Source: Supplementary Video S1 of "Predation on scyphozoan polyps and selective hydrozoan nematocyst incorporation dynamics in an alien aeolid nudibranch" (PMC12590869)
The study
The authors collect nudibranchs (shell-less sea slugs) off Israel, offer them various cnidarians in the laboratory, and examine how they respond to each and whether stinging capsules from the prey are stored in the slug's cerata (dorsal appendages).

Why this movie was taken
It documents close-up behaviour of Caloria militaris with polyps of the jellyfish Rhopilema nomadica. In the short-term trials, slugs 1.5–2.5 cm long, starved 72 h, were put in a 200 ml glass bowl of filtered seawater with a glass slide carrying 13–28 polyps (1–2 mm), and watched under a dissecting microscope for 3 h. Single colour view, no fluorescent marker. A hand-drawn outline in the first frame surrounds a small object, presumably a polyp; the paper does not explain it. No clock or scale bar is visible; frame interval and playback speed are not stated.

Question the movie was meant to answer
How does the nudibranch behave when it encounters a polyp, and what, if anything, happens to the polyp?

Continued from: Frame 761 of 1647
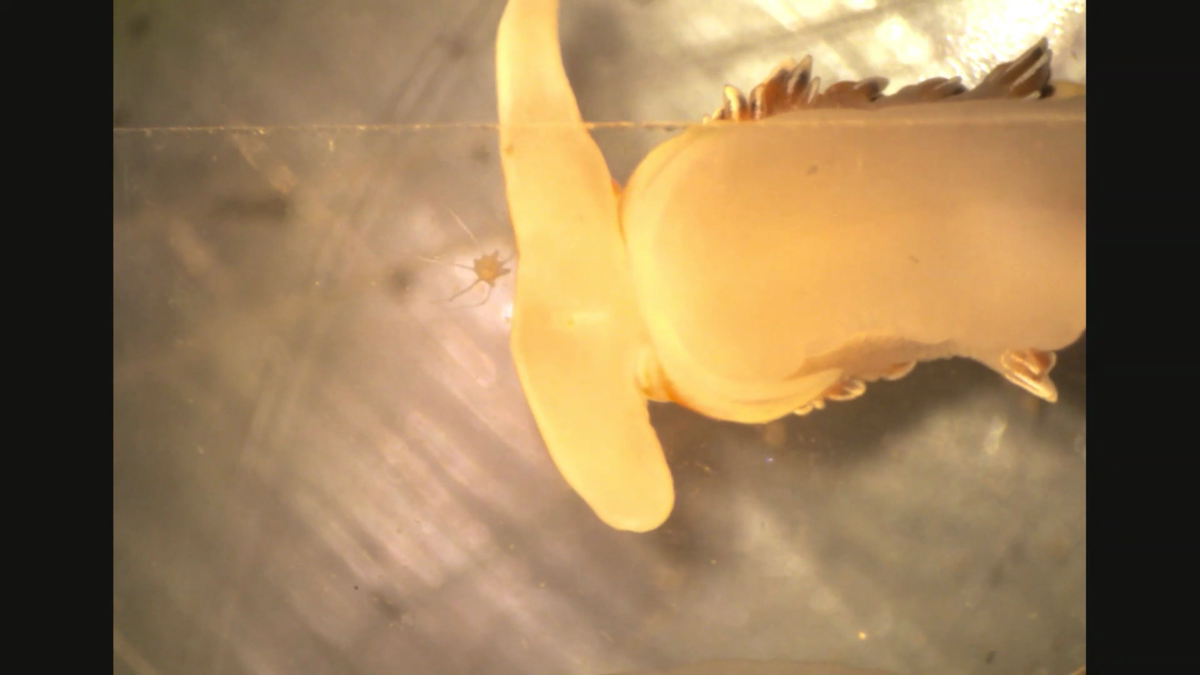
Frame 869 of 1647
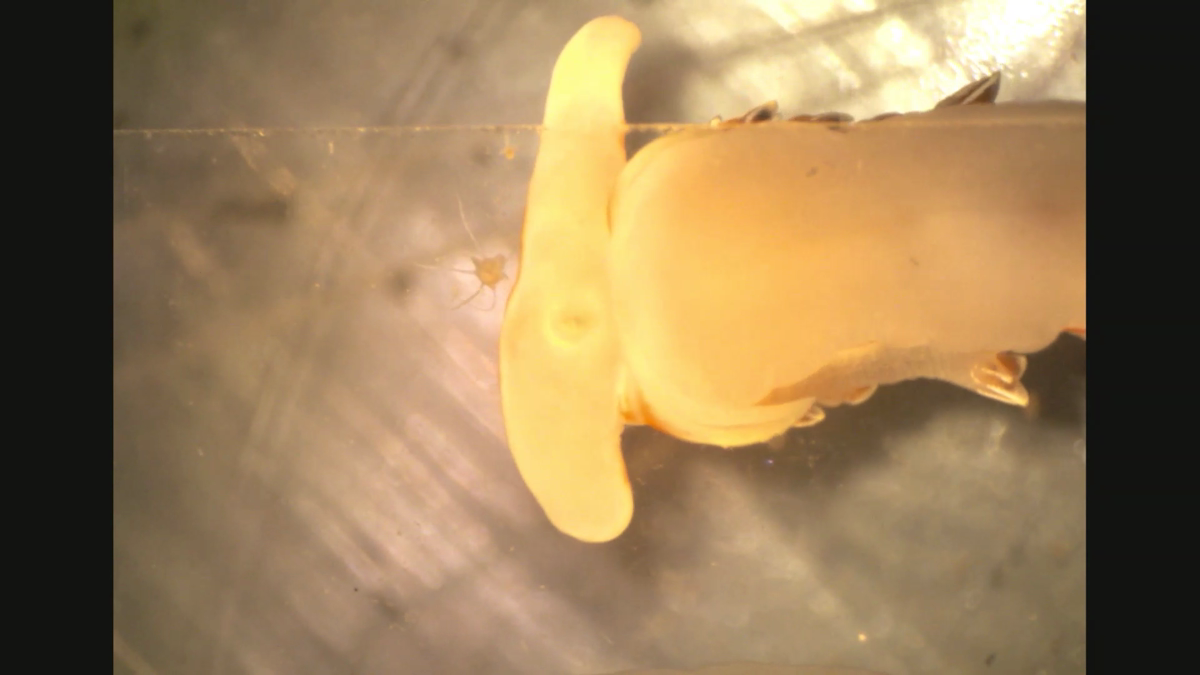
The slug shows its first possible feeding movement: its mouth region appears to open. The presumed mouth fold stays a narrow slit while the head squares up, then late in the interval rounds into a raised ring with a dark centre. Lip muscles probably shape this ring, perhaps as the feeding apparatus behind them (the buccal mass) moves forward. This strengthens the identification of the fold as the mouth, though no jaws or radula are visible and head tilt could exaggerate the change.

Beforehand, the head's front margin presses up to or slightly over the polyp's near side, then eases off. Chemical or touch cues from that contact could have triggered mouth opening, but timing alone cannot prove it. One oral tentacle shortens and curves back gradually, unlike the earlier abrupt recoil, while the fore-body swings slightly sideways.

The mouth remains behind and to one side of the polyp, so no bite has occurred. The polyp stays attached, its far tentacles still extended.

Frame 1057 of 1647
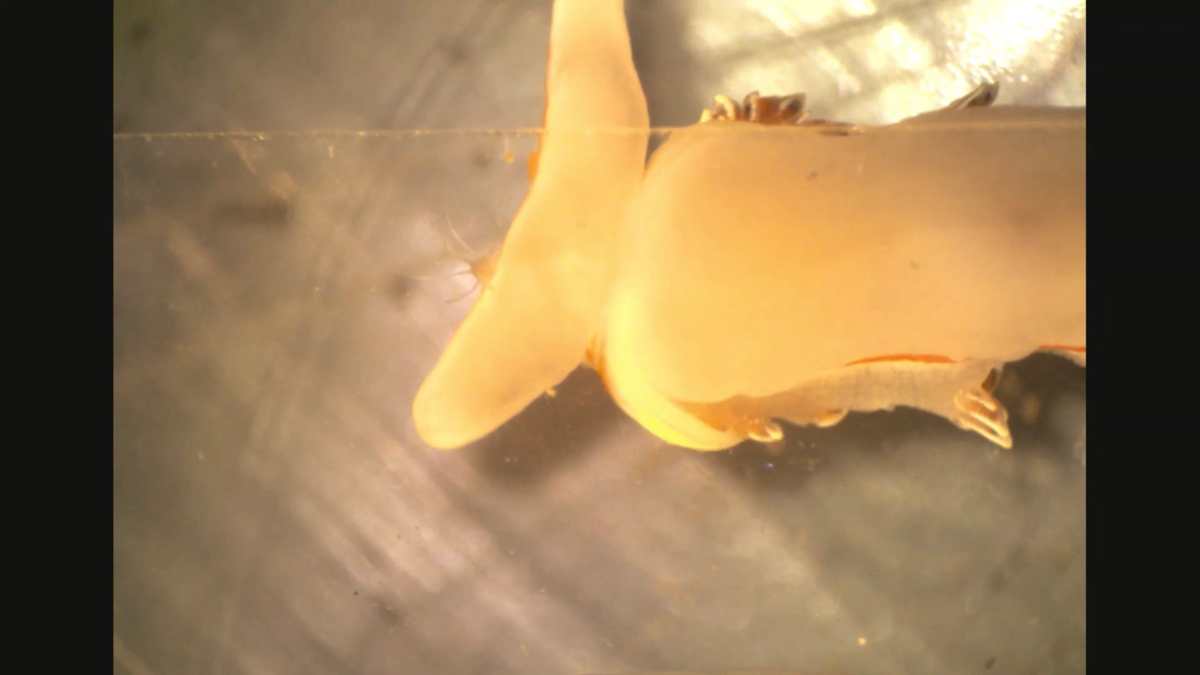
The slug closes its mouth without biting and goes back to sweeping its head across the polyp. The mouth ring stays raised at first, then shrinks to a small dark opening as the head and foot draw back slightly. It flattens to a faint pale patch as they edge forward again. Lip muscles probably closed it. Because the mouth stayed short of the polyp throughout, this looks more like an incomplete feeding movement or a brief mouth movement unrelated to prey than an attack, though head tilt could hide part of it.

After a pause, the head pivots faster and faster: one oral tentacle swings well forward beside the polyp and the opposite one reaches back. The head's margin now overlaps the near side of the polyp, so contact is likely, yet neither tentacle collapses as in the earlier recoil. This again suggests little effective stinging.

The polyp stays attached, its far tentacles still spread, so it shows no general contraction. Its covered side cannot be judged.

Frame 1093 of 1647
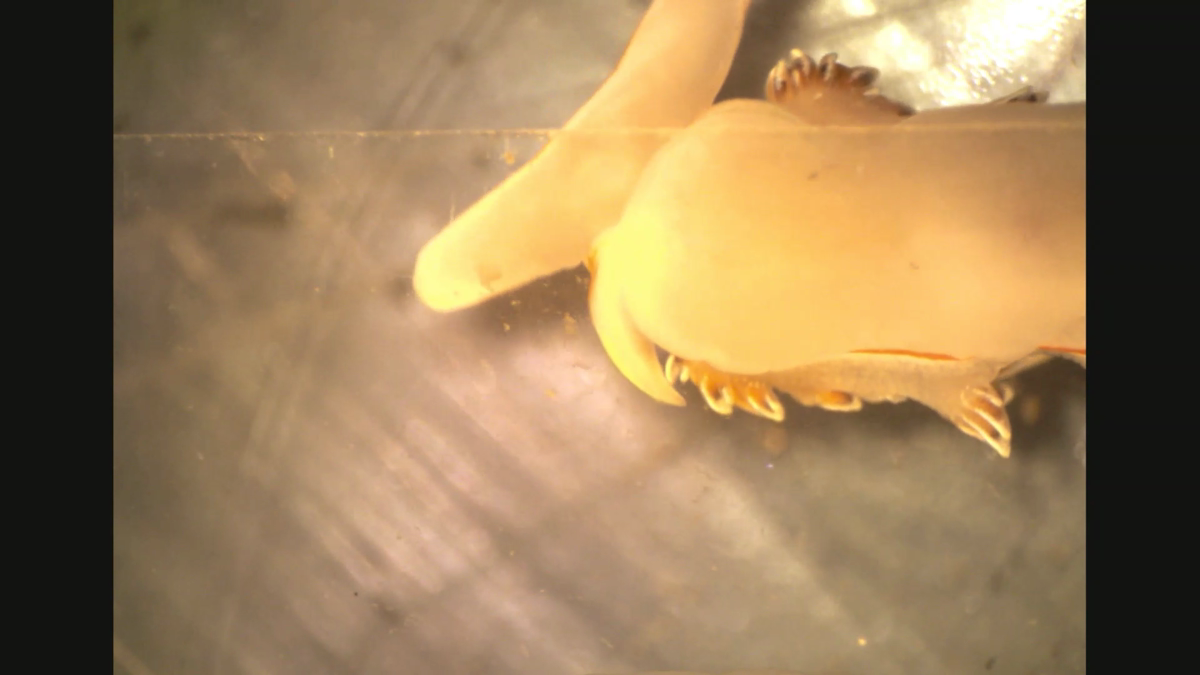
The slug sweeps an oral tentacle directly across the polyp without recoiling or biting. The head first draws back slightly, uncovering the near side of the polyp. It then pivots steadily, and the forward tentacle swings sideways until the polyp lies within its outline, close to the tip. The front of the foot turns the same way, exposing more flank cerata and a pointed front corner of the foot, so body-wall bending probably drives the sweep, with little forward crawling.

The polyp's body remains visible against the tentacle, probably because it sits on the glass between us and the slug. Contact is therefore likely but unproven. If it occurs, the slug now tolerates it on the very tentacle that collapsed in the first recoil, so any stinging is probably weaker, or the slug has become less responsive. The presumed mouth briefly shows as a pale patch, then swings aside, favouring sensory sampling over attack.

The polyp stays attached, with at least one fine tentacle projecting past the slug; the rest of its crown cannot be judged.

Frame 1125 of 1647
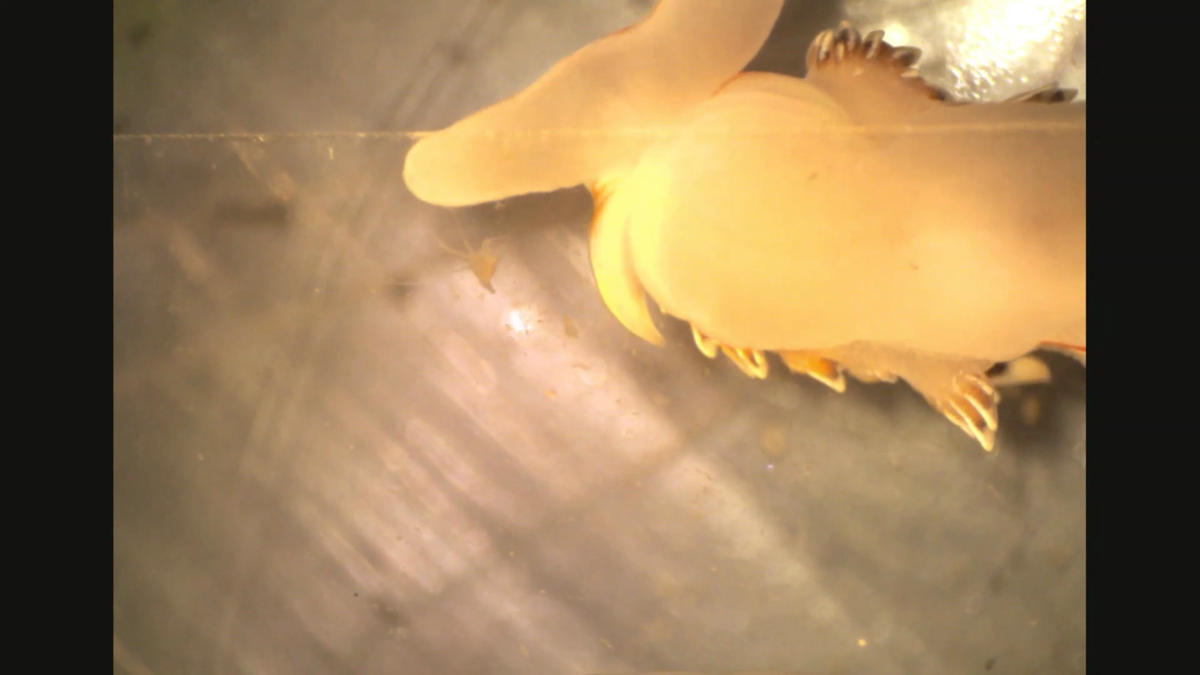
The slug carries its oral tentacle off the polyp without recoiling or biting, so this pass ends as sensory contact at most. The tentacle slides away steadily until its edge clears the polyp's body, almost stops beside the crown, then moves off again, keeping its length and rounded tip. The front of the foot shifts the same way, so body-wall bending probably steers the whole fore-body. A pause followed by departure could be sampling or mild avoidance, but it lacks the sudden shortening of the presumed sting response.

The polyp stays anchored and emerges whole, its cup and narrow stalk now clear in side view. Its tentacles first show against the slug's skin, supporting the view that the polyp lies between us and the slug. Several reach toward the departing oral tentacle and one is looped, through local contraction or bending by the contact. That loop is less obvious by the end while a long tentacle stays extended, so the crown has not closed.

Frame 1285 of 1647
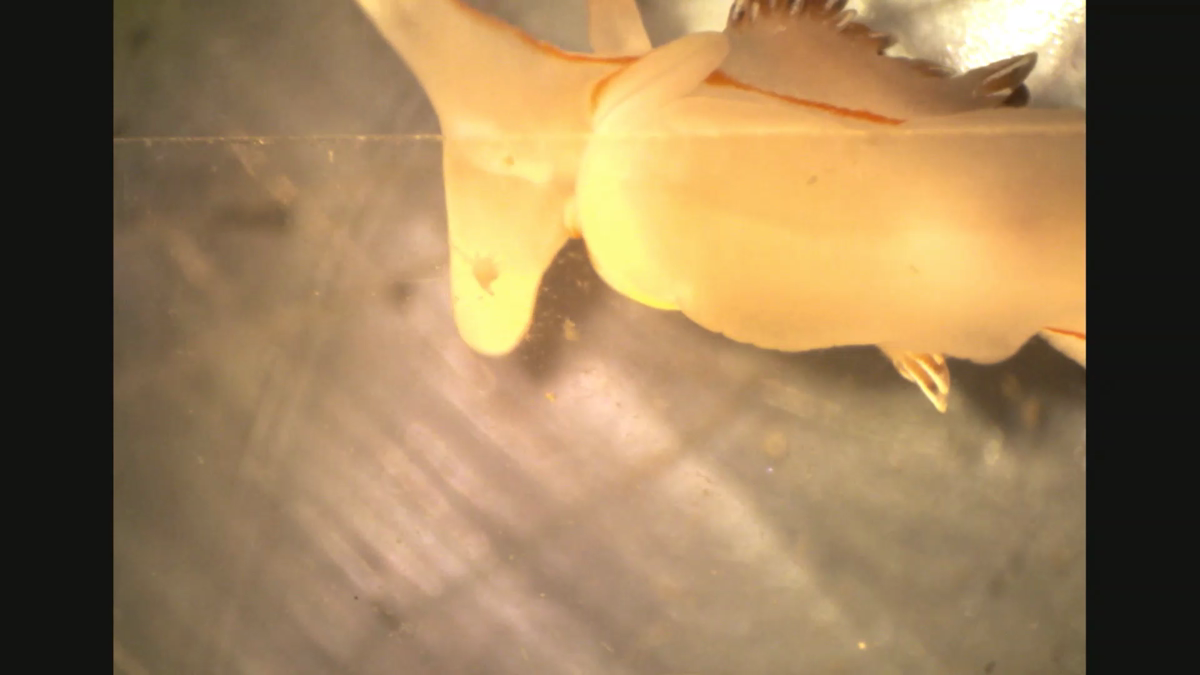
The slug brings the same oral tentacle back across the polyp, so its recent departure was not lasting avoidance. The tentacle first lingers just beyond the crown with only small shifts, while the fore-body straightens and the near flank cerata pass out of view. It then swings back faster and faster: its tip meets the polyp's edge, continues past, and leaves the polyp within the tentacle's outline. The foot barely advances, so body-wall bending again probably drives the sweep.

Contact is likely, yet the tentacle keeps its length and rounded tip. Repeated passes without recoil make an effective sting less likely, though weak nematocyst discharge would be invisible. The presumed mouth region returns to view as a pale patch, but does not open visibly or reach the polyp, favouring sensory sampling over attack.

The polyp stays attached. One long tentacle curls into a loop as the slug arrives, through contraction or bending; the body then looks more compact, perhaps contracted, pressed or tilted.

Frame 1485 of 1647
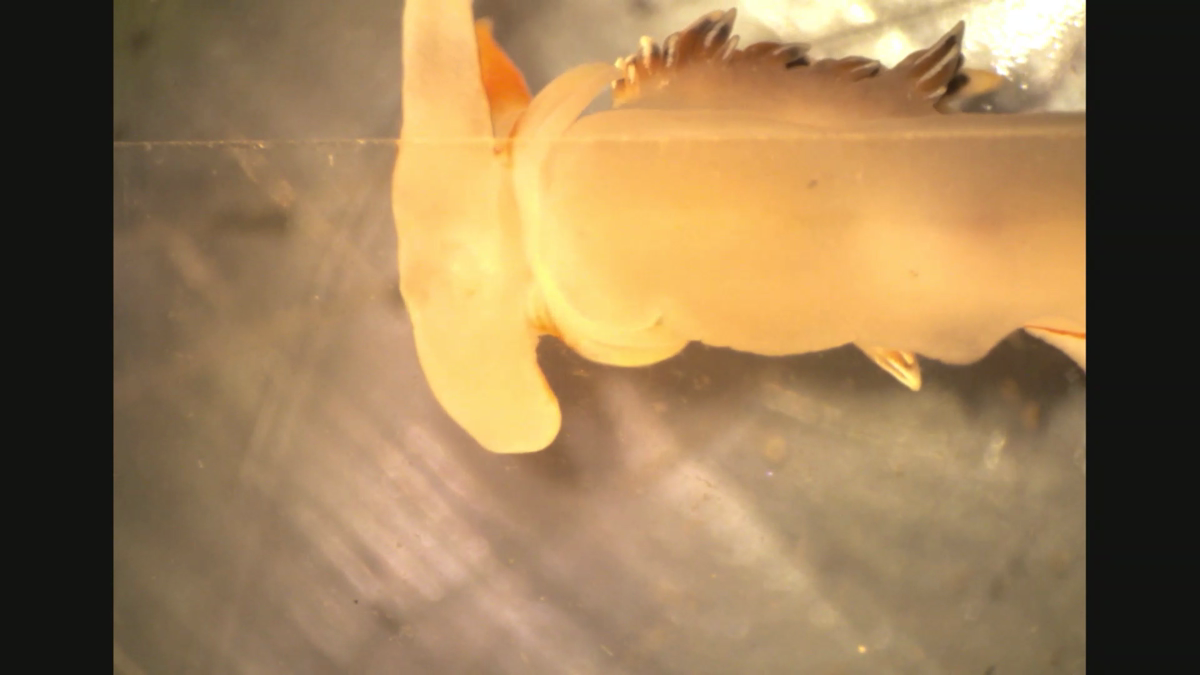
The slug brings its mouth to the polyp, the closest approach yet to an attack. The oral tentacle first slides on, and the head lifts or tilts clear enough to reveal the polyp at its front margin, still attached with fine tentacles projecting outward. The head then squares up and covers it, while the foot's leading edge creeps steadily forward. This adds crawling to the earlier pivoting and carries the narrow mouth slit right up to the polyp. There the slit gives way to a broader, diffuse pale patch, perhaps as the lips begin to part, although head tilt could do the same.

The near oral tentacle curls back gradually without collapsing, so no strong sting response is evident. Aeolids such as *Cuthonella concinna* find a feeding spot with the lips and oral tentacles before extending the buccal mass [PMC9670572], and this approach fits that order. No jaws, radula or swallowing can be seen.

The polyp is probably not yet eaten. It stays visible, ever more faintly, through the first part of the covering, then as a small darker spot close to its anchor, just beyond the approaching slit. The slit moves much farther than the spot, so the spot is not a mark on the slug's skin. It is smaller than the open polyp, probably because the polyp has contracted or been pressed over.

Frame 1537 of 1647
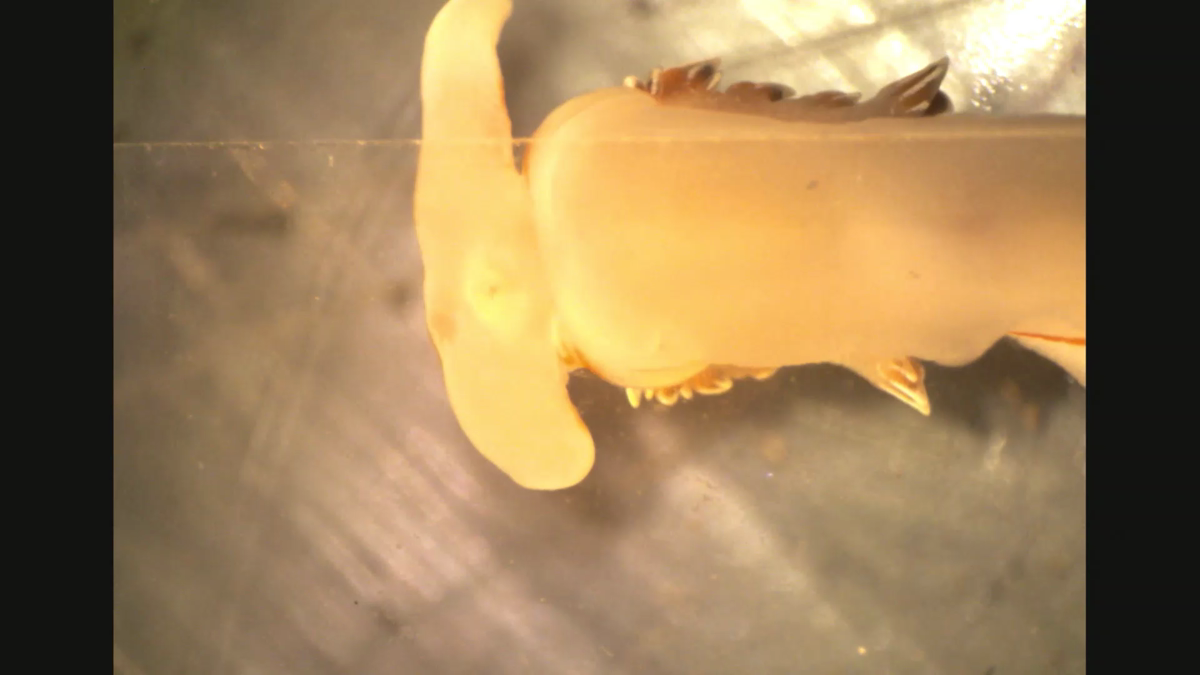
The slug opens its mouth onto the polyp and probably takes it in. The lips first part into an arched slit beside the small dark spot that is probably the polyp. The slit moves onto the spot, and by frames 1501–1507 a much wider opening, ringed by raised lips, encloses it. The ring then tightens to a small dark pore over the polyp's site, and no separate spot can be seen. Lip muscles probably shape this, with the buccal mass pushing out from behind to grip the prey. It differs from the earlier mouth opening, which stayed short of the polyp, and is best read as a bite or engulfment. Jaws, radula and the moment of swallowing remain hidden, so the polyp could instead be pressed beneath the lips.

The mouth then holds its place while the front margin of the head draws back slightly and smoothly, as expected if the lips have hold of something on the glass. No tentacle collapses, so there is no sign of a strong sting. The fore-body also rolls: the rhinophore and far cerata become hidden as near-flank cerata emerge and the foot's front folds flatten, probably through uneven body-wall contraction.

A darker patch near the head margin lies well away from the polyp's anchor. A similar patch accompanied the earlier mouth opening, so it is probably a skin fold or pigment of the slug.

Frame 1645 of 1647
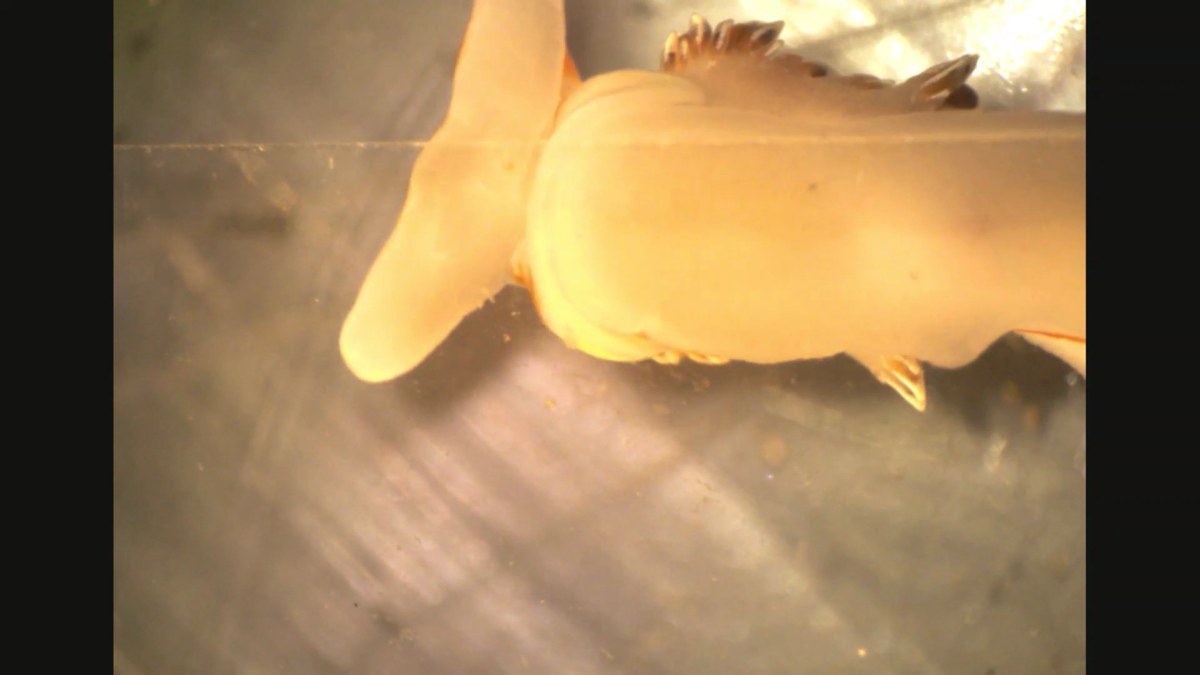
The slug keeps its mouth on the polyp's site, working it open and shut, then turns away, probably after feeding. The raised ring stays in place until about frame 1600 while its pore narrows and widens, with two clear openings near 1570 and 1594. Repeated opening fits cycles of the lips and radula; in another gastropod, *Lymnaea*, food cues at the lips start rhythmic biting movements [PMC3350398]. The radula is not visible here, so swallowing is inferred. Then the ring slides toward the foot and flattens, probably as the lips relax and the head tilts. The near oral tentacle swings forward slowly, then faster, without shortening, so the departure does not look like a sting reflex. The foot hardly advances, but the fore-body rolls back and exposes the far cerata, so body-wall muscle again drives the turn.

The polyp's rounded body does not reappear once the mouth has left, although it often showed against the slug's skin during earlier passes. At the end, only a small pale blob and tiny projections show at the head's edge, at the polyp's anchor. They could be a stalk stump or torn remains, contracted tentacles of a surviving polyp, mucus or debris. The site is still partly covered, and the polyp has been very faint under the head before, so its absence is not certain.

The movie therefore ends with probable feeding: the mouth encloses the polyp, works over its site and leaves no recognisable body.

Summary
A crawling predator repeatedly meets an anchored, stinging polyp and finally puts its mouth over it. The slug's body-wall muscles swing its head while its foot creeps forward; its oral tentacles probably sample touch and chemical cues. The polyp holds its tentacles open, and polyps generally defend themselves with nematocysts. Only frame numbers are available as times.

The slug scans without clear contact until about frame 349. One oral tentacle crosses the polyp at 364–376, pauses just beyond it, and abruptly shortens at 385–394, possibly after a sting, then lengthens again. The slug returns by 509 and covers the polyp by 553, but snatches its head away at 556–562 in a second, milder recoil. Its mouth opens near 869, short of the polyp, and closes by 1057. Tentacle sweeps cross the polyp around 1093 and 1285 without recoil. From about 1366 the head covers the polyp, which stays faintly visible until the mouth opens beside it and encloses it at 1489–1507. The mouth holds that site until about 1600, widening at 1570 and 1594, then leaves. No polyp body is recognisable afterwards.

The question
The slug approaches repeatedly, probably touches the polyp with its head and oral tentacles, recoils twice (385–394, 556–562) and comes back each time. It opens its mouth once short of the polyp (869), then opens it onto the polyp (1489–1507) and works there for about 100 frames. Feeding is therefore the best reading, and the authors' supplement labels the movie as feeding, but jaws, radula and swallowing cannot be seen. The polyp survives the earlier encounters attached and apparently whole (653, 761, 1125), with tentacles that bend or shorten temporarily. It was probably eaten, at least in large part. At 1645 only a small pale blob and fine projections mark its anchor, which could be remains, mucus or a contracted survivor; the site is still partly covered.

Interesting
1. The slug's recoils weakened: a full collapse of one oral tentacle (385–394), a fast partial withdrawal (556–562), then none at later overlaps (1093, 1285), although 1093 involved the same tentacle that collapsed. The slug may habituate or be protected by mucus, or the polyp may have spent its local nematocysts. The difference is clear; the cause is a guess. Staining discharged capsules on the skin after counted touches, and comparing fresh with nematocyst-depleted polyps, would help separate these.

2. The mouth opened twice with different outcomes. At 869 it opened to one side of the polyp and closed again; at 1489–1507 it opened on the polyp and stayed. Cues on the head may start the feeding movement while contact at the lips decides whether it continues, or the first opening may be unrelated to prey. Compare opening rates near live polyps, polyp extract and bare glass, with side-view video.

3. The polyp leaned toward the departing slug, showing its stalk, after three passes (376–391, 562–565, 1096–1125). Fine strands bridged the gap at 562–577, and long tentacles reached the slug's edge at 1108–1120. It soon righted itself the first two times but stayed side-on after the third. Clinging tentacles or dragged water could pull it over, or it could bend actively. The lean is clear; its cause is not. Compare live polyps with muscle-relaxed polyps stroked by an inert probe.

